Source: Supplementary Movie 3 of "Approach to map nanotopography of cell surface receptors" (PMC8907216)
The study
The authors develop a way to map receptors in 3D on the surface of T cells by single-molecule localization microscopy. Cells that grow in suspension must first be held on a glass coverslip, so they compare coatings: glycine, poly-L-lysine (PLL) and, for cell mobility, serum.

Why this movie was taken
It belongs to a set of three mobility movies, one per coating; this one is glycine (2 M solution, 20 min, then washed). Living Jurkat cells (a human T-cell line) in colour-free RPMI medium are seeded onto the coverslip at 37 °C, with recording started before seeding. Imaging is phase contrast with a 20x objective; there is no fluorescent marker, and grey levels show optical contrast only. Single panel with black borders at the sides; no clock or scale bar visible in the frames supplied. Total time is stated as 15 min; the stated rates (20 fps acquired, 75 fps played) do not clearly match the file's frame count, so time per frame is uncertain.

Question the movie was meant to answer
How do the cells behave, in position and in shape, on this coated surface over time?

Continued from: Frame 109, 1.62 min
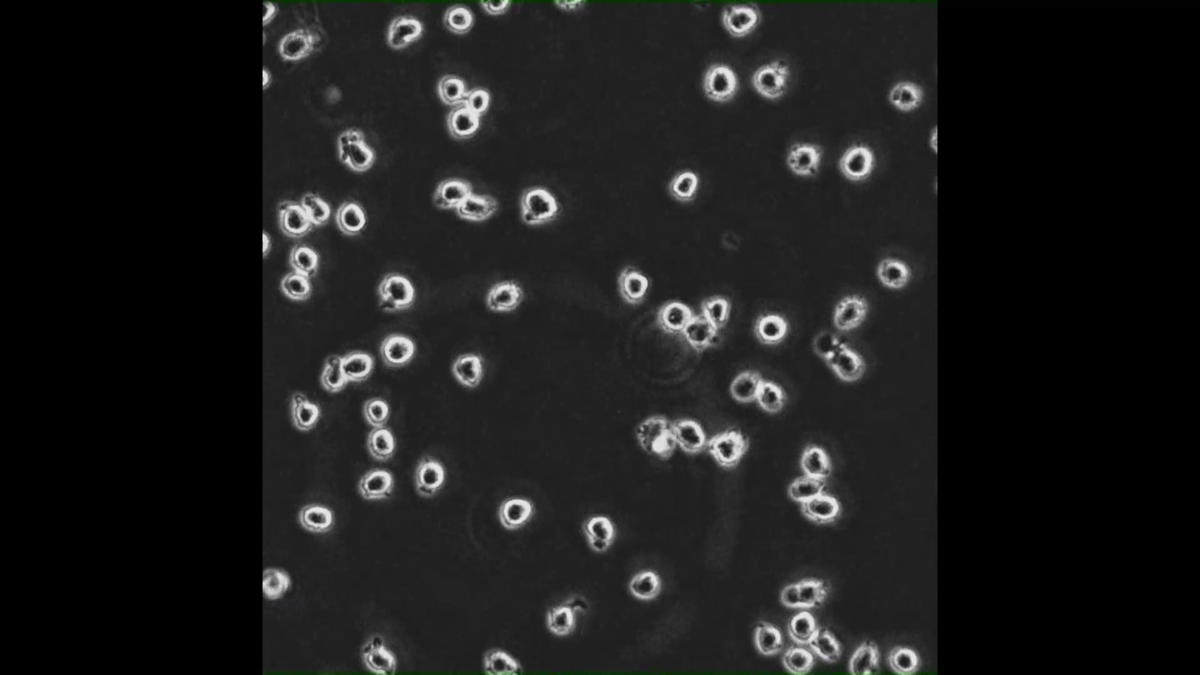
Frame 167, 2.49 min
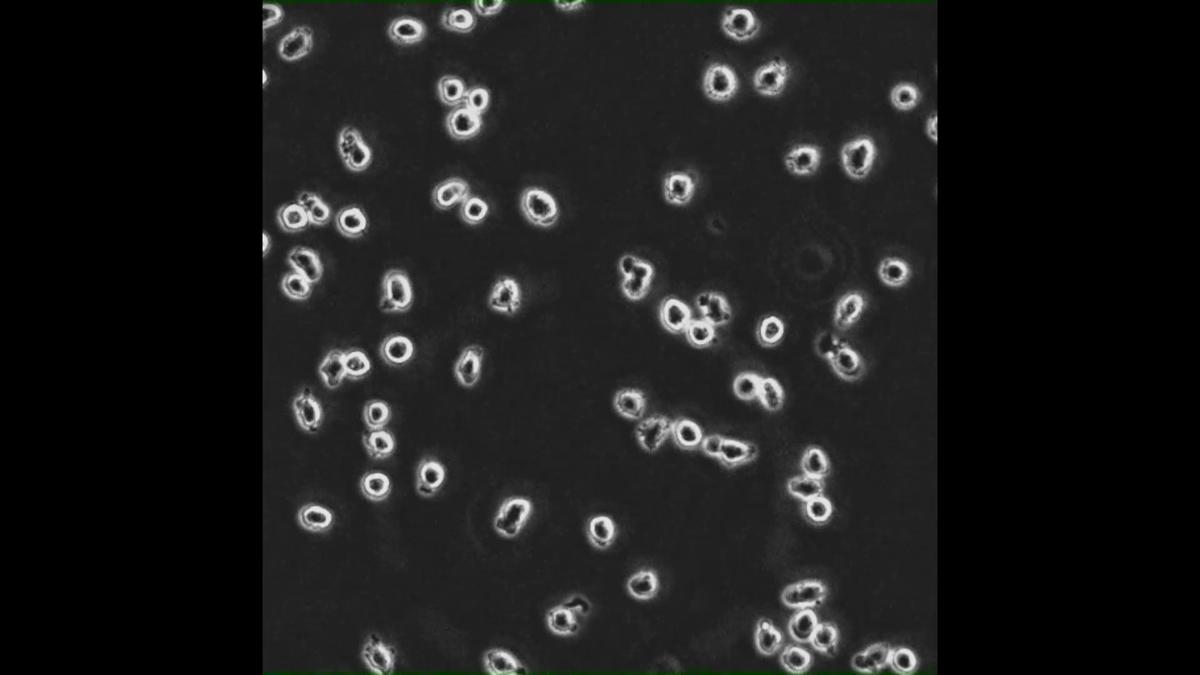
With the influx nearly over, the main activity shifts from capture to cortical remodelling in Jurkat cells that stay in place. The late arrival over the lower-central row slides off its resident, sharpens and stops just downstream. Another cell leaves at the left edge, and a few defocused cells still pass overhead.

The cell left of the central cluster elongates progressively, then shows a round lobe at its upper end. The row's right cell extends a dark lobe toward its neighbour, while the large cell in the upper centre loses its lower-left bump and gains a crescent on the opposite flank. Such rounded, weakly haloed lobes suggest blebs: cortical tension drives cytoplasm out where membrane detaches, and rebuilt cortex can pull it back. Turning could explain some changes.

Shape change is not one-way: several cells become rounder. Centres move less than a cell diameter, and no flat margin forms, so glycine limits displacement while the cortex remains active.

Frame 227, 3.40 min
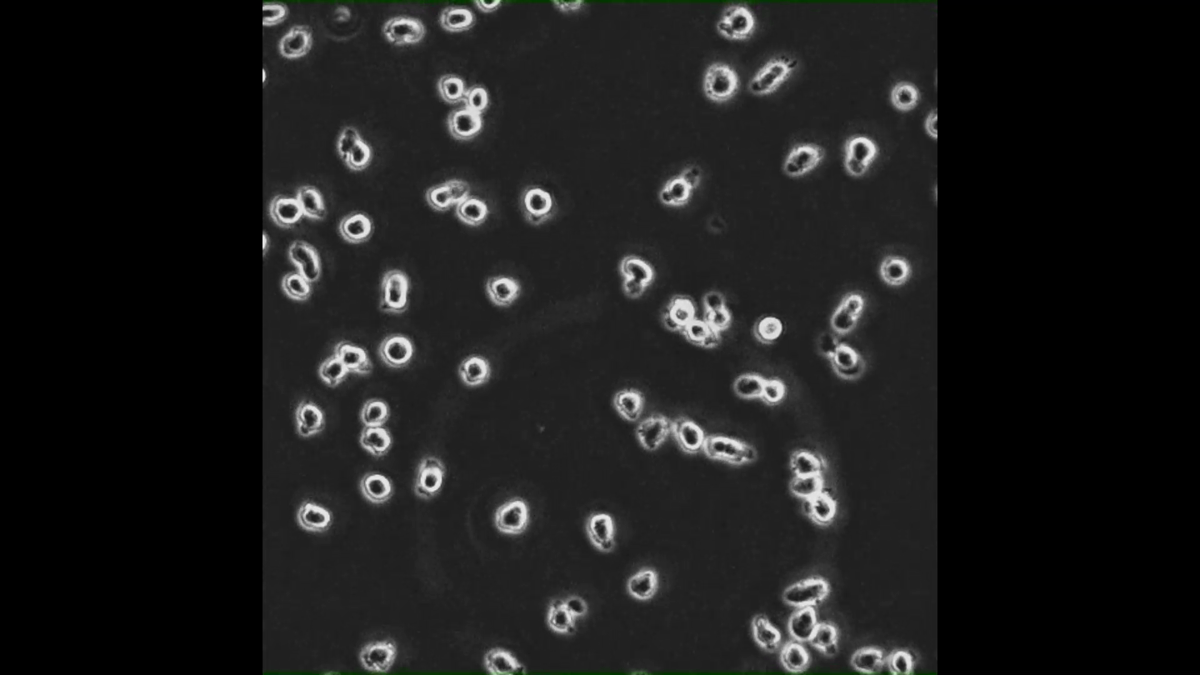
The captured Jurkat cells stay put while their cortex keeps driving them between round, lobed and elongated shapes. Two suspended cells drift to the upper left without landing, one of them across the whole field, so the current persists, yet most residents shift only slightly.

In the upper right, one cell stretches gradually into a rod with dark, knobbly material at its outer end, while a nearby cell pinches into a snowman shape and another pushes out a dim lobe. Several of these long axes lie across the flow, so internal actomyosin tension, blebbing or early polarization is likelier than passive stretching. Meanwhile, the left-hand spindle cell shortens within about half a minute and then rounds, and its irregular neighbour smooths more gradually, so elongation is reversible.

Near the bottom, the dark projection I thought might be debris becomes a compact, haloed lobe, favouring a bleb or a small attached cell. The isolated cell beside the central cluster turns bright inside without travelling, probably by rounding upward or lifting slightly. None spreads visibly.

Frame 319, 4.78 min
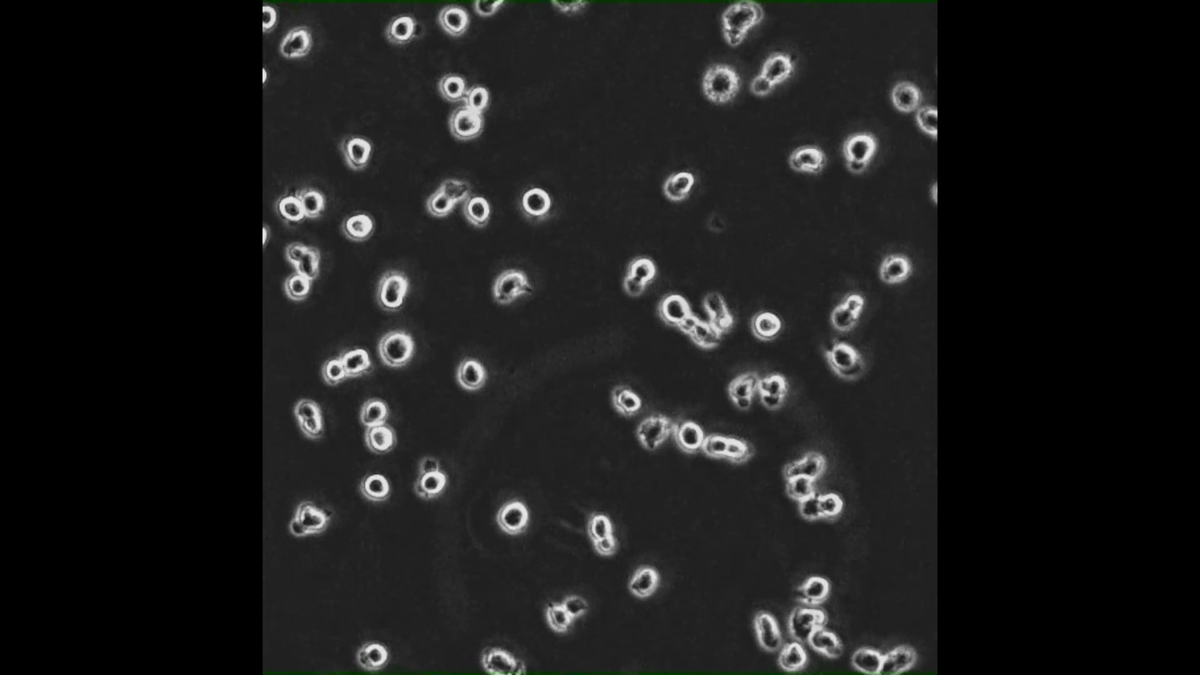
With no new landings evident, the captured Jurkat cells mainly remodel in place, pushing lobes out and drawing others back with little net travel. The upper-right rod shortens, loses its outer knobs and forms a round lobe at the opposite end, so its polarity is not stable. The topmost cell there stretches into a tail, and the cell below centre narrows at a neck, leaving a rounded bulge that stays joined. The touching pair separates slightly and both members gain dark lobes.

Other lobes retract: one cell above the central cluster becomes a compact oval, the dark projection at its right almost disappears, and an elongated lower-right cell rounds up. Actomyosin pressure probably inflates these blebs, and cortex rebuilt beneath the membrane pulls some back. Without enough traction, such protrusion would not move the cell. Necked shapes could include division, but many are unequal or reversible.

The isolated cell regains a dark centre, so its brightening was transient rather than lasting detachment. Two large cells, one in the upper right and one beside the left-hand pair, end with a halo about a tenth weaker, and the second is also slightly wider. This may be the first hint of flattening or swelling.

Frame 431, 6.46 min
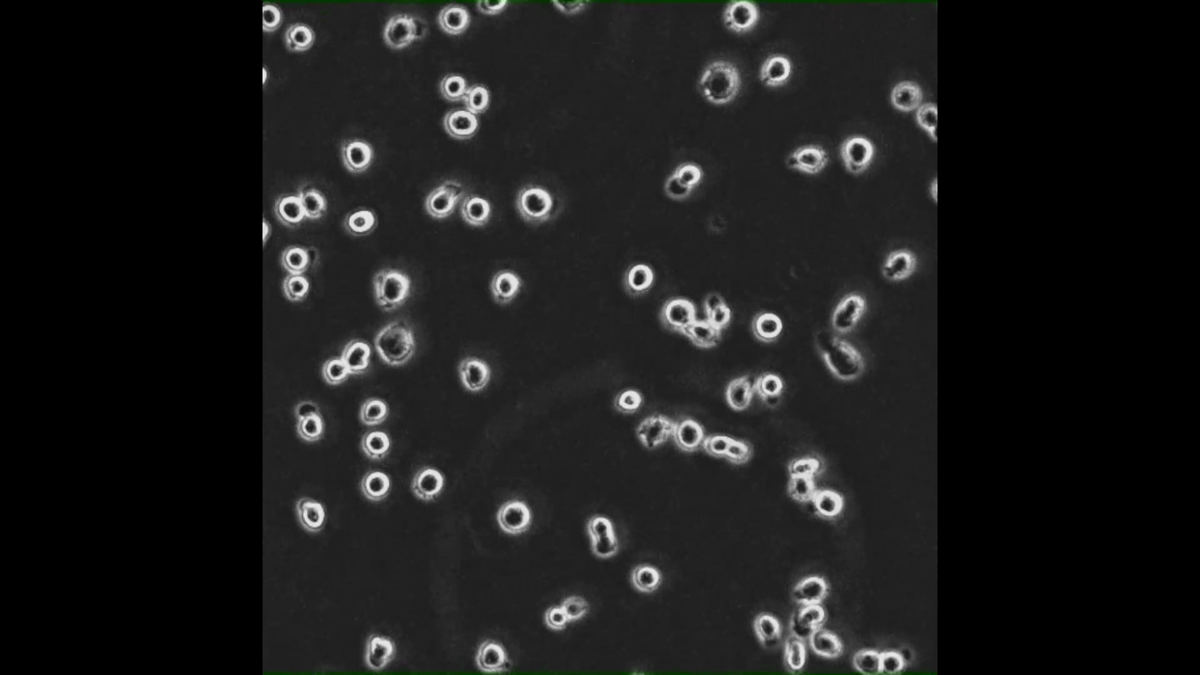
Retraction now outpaces lobe formation in the held Jurkat cells: the topmost right-hand cell pulls in its tail, its neighbour loses its round bulge, and the cells above the central cluster and on the left become compact. This reversibility fits actin and myosin rebuilding a contractile cortex beneath blebs and argues against division for those cells. Blebbing has not ended: one left-hand cell gathers a dark cap at one end, and another above the central cluster pinches out a dim lobe.

A minority diverge. The large cells beside the left-hand pair and in the upper right keep widening while their halos fade by a sixth to a fifth. The angular cell at right becomes broader, longer and dimmer, and a cell at the upper-left edge begins to dim as well. Flattening against the glass would thin these cells and weaken their contrast. Swelling or membrane damage, which dilutes the cytoplasm, could look similar.

A touching left-hand pair separates by a small gap, but most centres barely shift: glycine still holds position better than shape.

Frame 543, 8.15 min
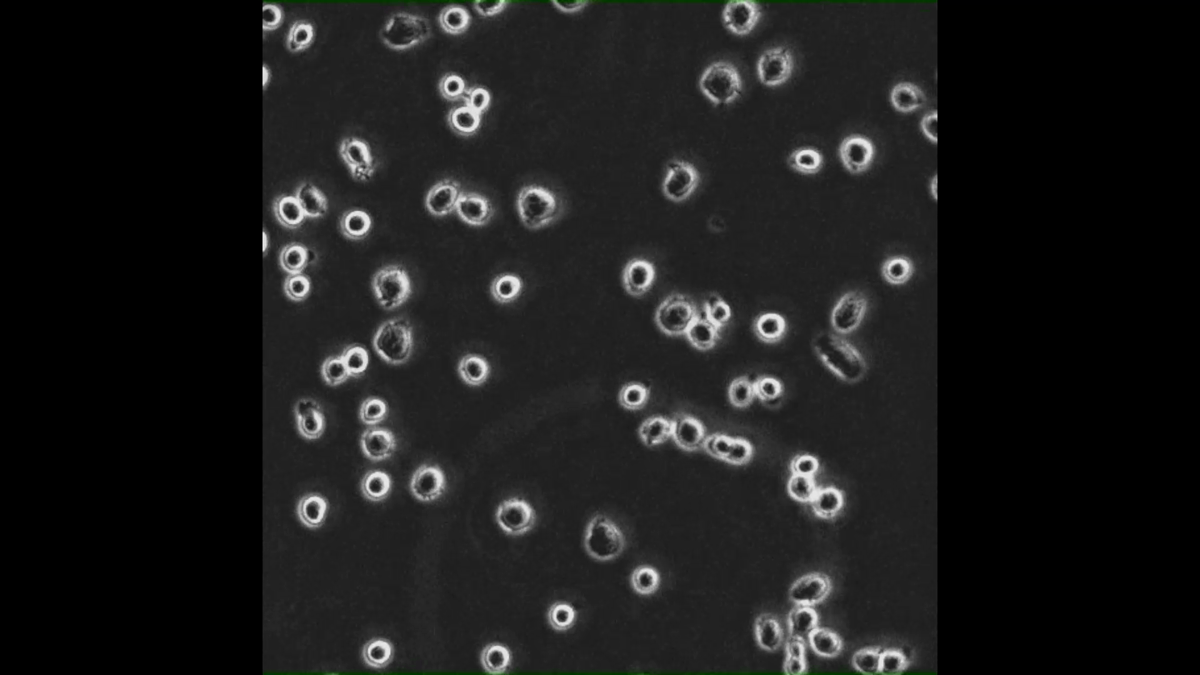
Loss of the rounded form is spreading to more of the held Jurkat cells. The cell left of the central cluster widens steadily while its halo thins. The peanut-shaped cell near the bottom and the necked one above the cluster merge their lobes into single, broader, dimmer bodies, which argues against division for both. A cell near the upper-left edge and one at upper right change similarly. Flattening against the glass would thin the cells and weaken phase contrast, perhaps as contacts accumulate and cortical tension relaxes. Swelling or leaky membranes remain possible, since no clear thin lamella surrounds them.

The response is not uniform. Right-hand and lower-left cells round up, and the dim partner in the lower-central pair shrinks until one round cell remains, so it was probably a lobe being withdrawn. Conversely, one upper-left cell pushes out a knobbly tail, probably a cluster of blebs.

Centres barely shift, so position stays stable even as glycine increasingly fails to preserve shape.

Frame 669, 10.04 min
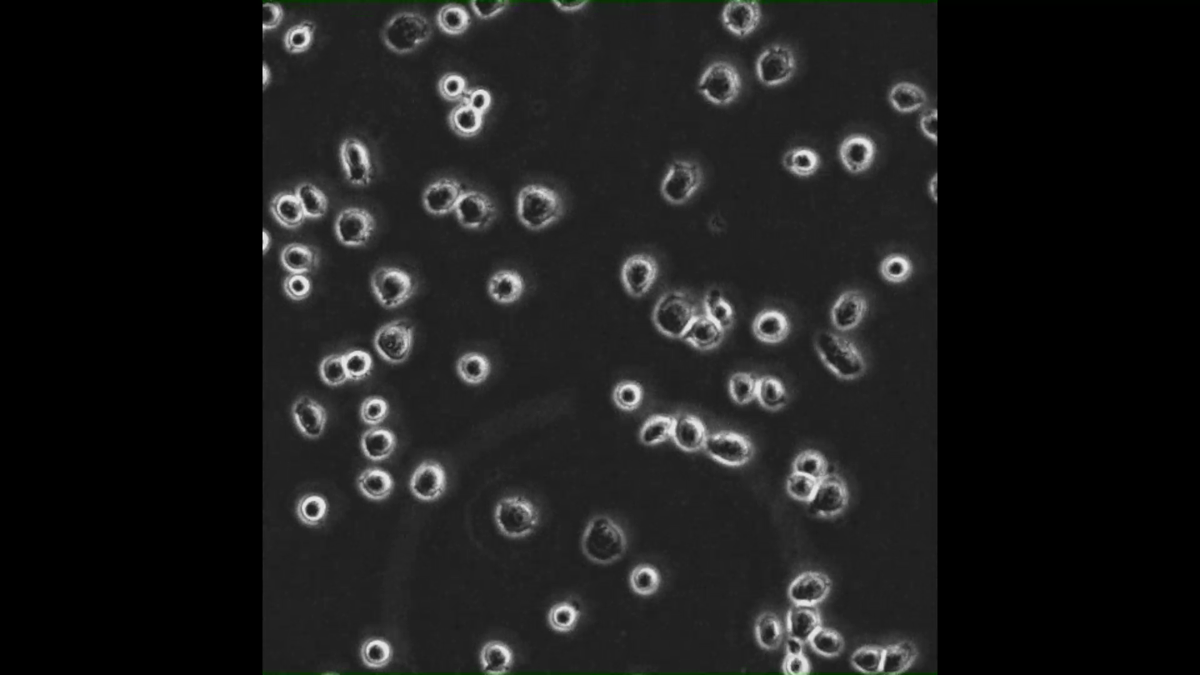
The Jurkat cells continue to lose their rounded form one by one, each on its own schedule. The right member of the lower-right trio goes from compact and bright-haloed to broad, dim and granular in about a minute, then changes little. The isolated left-hand cell below the touching pair widens similarly fast, while the large lower-central cell dims more gradually. This asynchrony argues against a sudden field-wide change in the medium. Each cell may flatten as glass contacts accumulate and cortical tension falls, but individual swelling or membrane leakage would look alike.

Broadening cells now press against neighbours: the trio and central cluster form straighter shared edges, from crowding or cell adhesion.

Lobes still merge. The twin-centred cell ending the lower-central row becomes one oval, so it was probably not dividing. The upper-left cell takes back its bright-rimmed knobs, as blebs would be, but the same end then turns dark and bristles with short, fine spikes. These look more like actin-supported fingers than blebs. A new side lobe appears on an upper-right cell.

Many cells remain round, and centres barely move.

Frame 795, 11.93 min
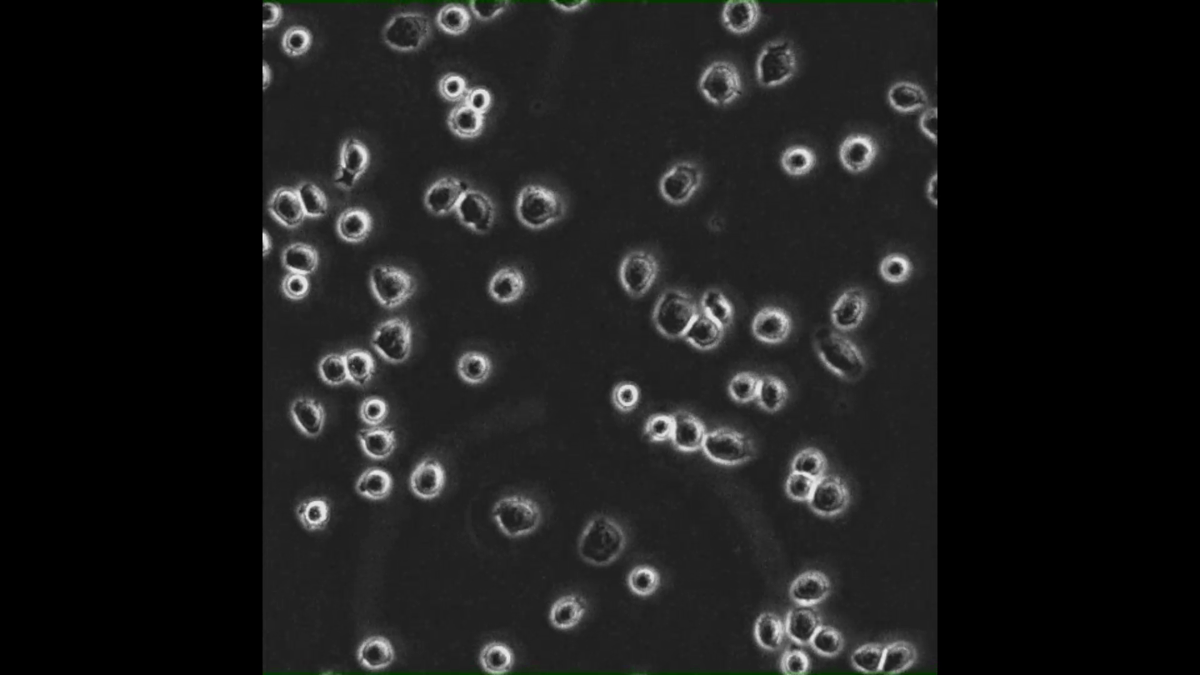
Rounding up and loss of the rounded form now run side by side in the held Jurkat cells. The isolated cell below the left-hand touching pair regains roughly half of its lost halo, while its width hardly changes. A cell with a lasting leak would be unlikely to recover contrast, so partial re-tensing of its actomyosin cortex is likelier. The left end of the lower-central row contracts abruptly: it stays elongated for most of the interval, then rounds up within the last third of a minute.

Lobes withdraw from the upper-right cell and the right side of the central cluster, as expected of healing blebs. The elongated upper-left cell does something different: thin, straight dark fingers reach out sideways from its dark end, then gather into a short, pointed, forked tail. Thin fingers that persist and regroup suggest actin-supported protrusions rather than blebs. A companion movie of one CD4-GFP Jurkat cell on glycine shows many such fingers around its glass contact. The lower-left cell turns from smooth to lobed.

Other cells go the opposite way: a compact cell near the bottom becomes a dimmer oval, the isolated cell beside the central cluster broadens, and the large lower-central cell stays broad and faint, so leakage remains possible there. Centres still barely shift.

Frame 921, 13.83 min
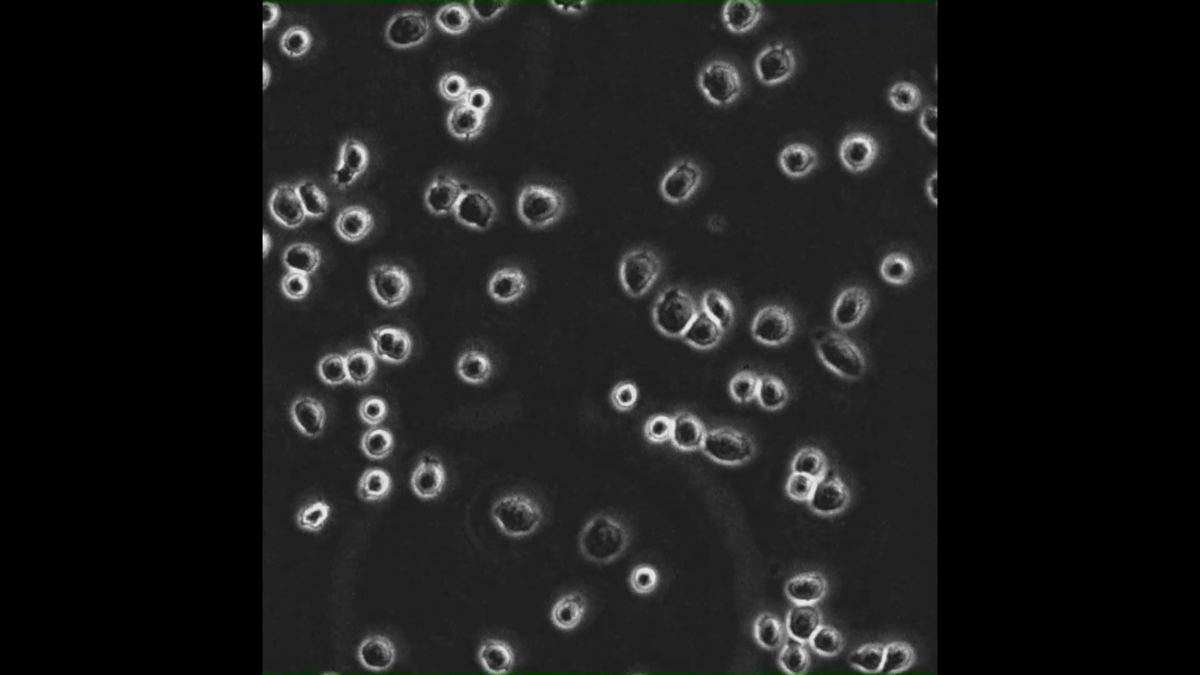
Broadening remains reversible in some of the held Jurkat cells. The large, dim cell beside the lower left-hand pair keeps its width at first, then within about a minute narrows, regains roughly half of its lost halo and becomes a shorter body with two dark lobes. Actomyosin contraction of the cortex probably drives this. Recovery of contrast argues against lasting membrane leakage there, and suggests that any flattened contact with glass can be withdrawn. The upper-left granular cell and the angular upper-right one also become smoother and more compact.

Protrusions come and go at different speeds: in the left-hand column one cell loses its side lobe within about fifteen seconds, while the cell above draws in its pointed corners over most of a minute. The oval beside them pushes out a small dark projection late on. The upper-left cell keeps its tail, which regroups from a fork into a dark knob bristling with short points. That fits actin-supported fingers better than smooth, round blebs.

Others loosen: the bottom cell of the lower-right cluster and a bright upper-right cell broaden and dim. The large lower-central cell stays faint, so damage remains possible there. Centres still move by less than a cell diameter: glycine keeps cells in place, but not in shape.

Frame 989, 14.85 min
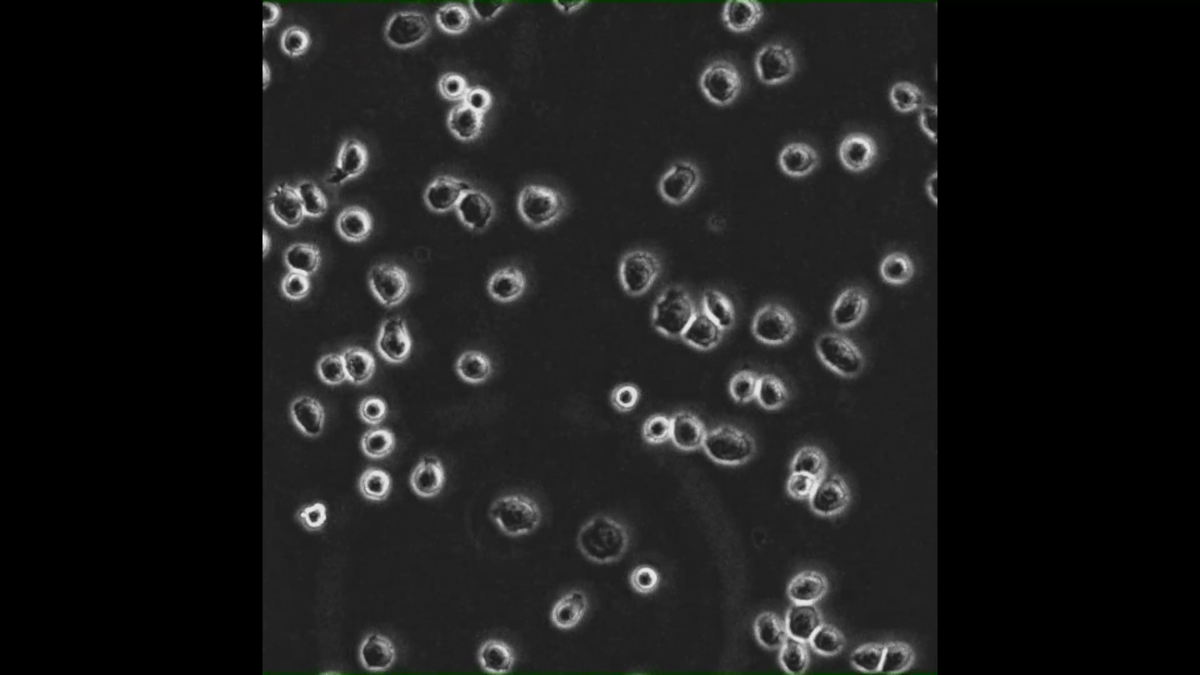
The held Jurkat cells end the recording as they have spent most of it, remodelling their surface without travelling. The cell beside the lower left-hand pair, just contracted into two dark lobes, fuses them into one body within about half a minute, so it was not dividing. It then lengthens across its former axis and gathers dark knobs at its upper end. Such quick repolarization suggests that actomyosin tension shifts around the cortex; some turning in place could add to it.

The outer member of the uppermost left-hand pair grows a crown of short dark spikes on its free edge within about half a minute, while the upper-left cell's bristling knob opens into a star and then narrows into a pointed tail. Spikes this thin are probably supported by actin bundles, as T-cell microvilli are (PMC8006438), rather than being blebs. Elsewhere, the elongated right-hand cell loses its end projection and the small bright lower-left cell becomes more compact.

The large lower-central cell remains faint and broad, so damage stays possible, but its interior keeps rearranging over seconds, as in other broadened cells. That fits a flattened living cell, without proving it. Overall, glycine holds position well over this period, but leaves shape dynamic and variable between cells.

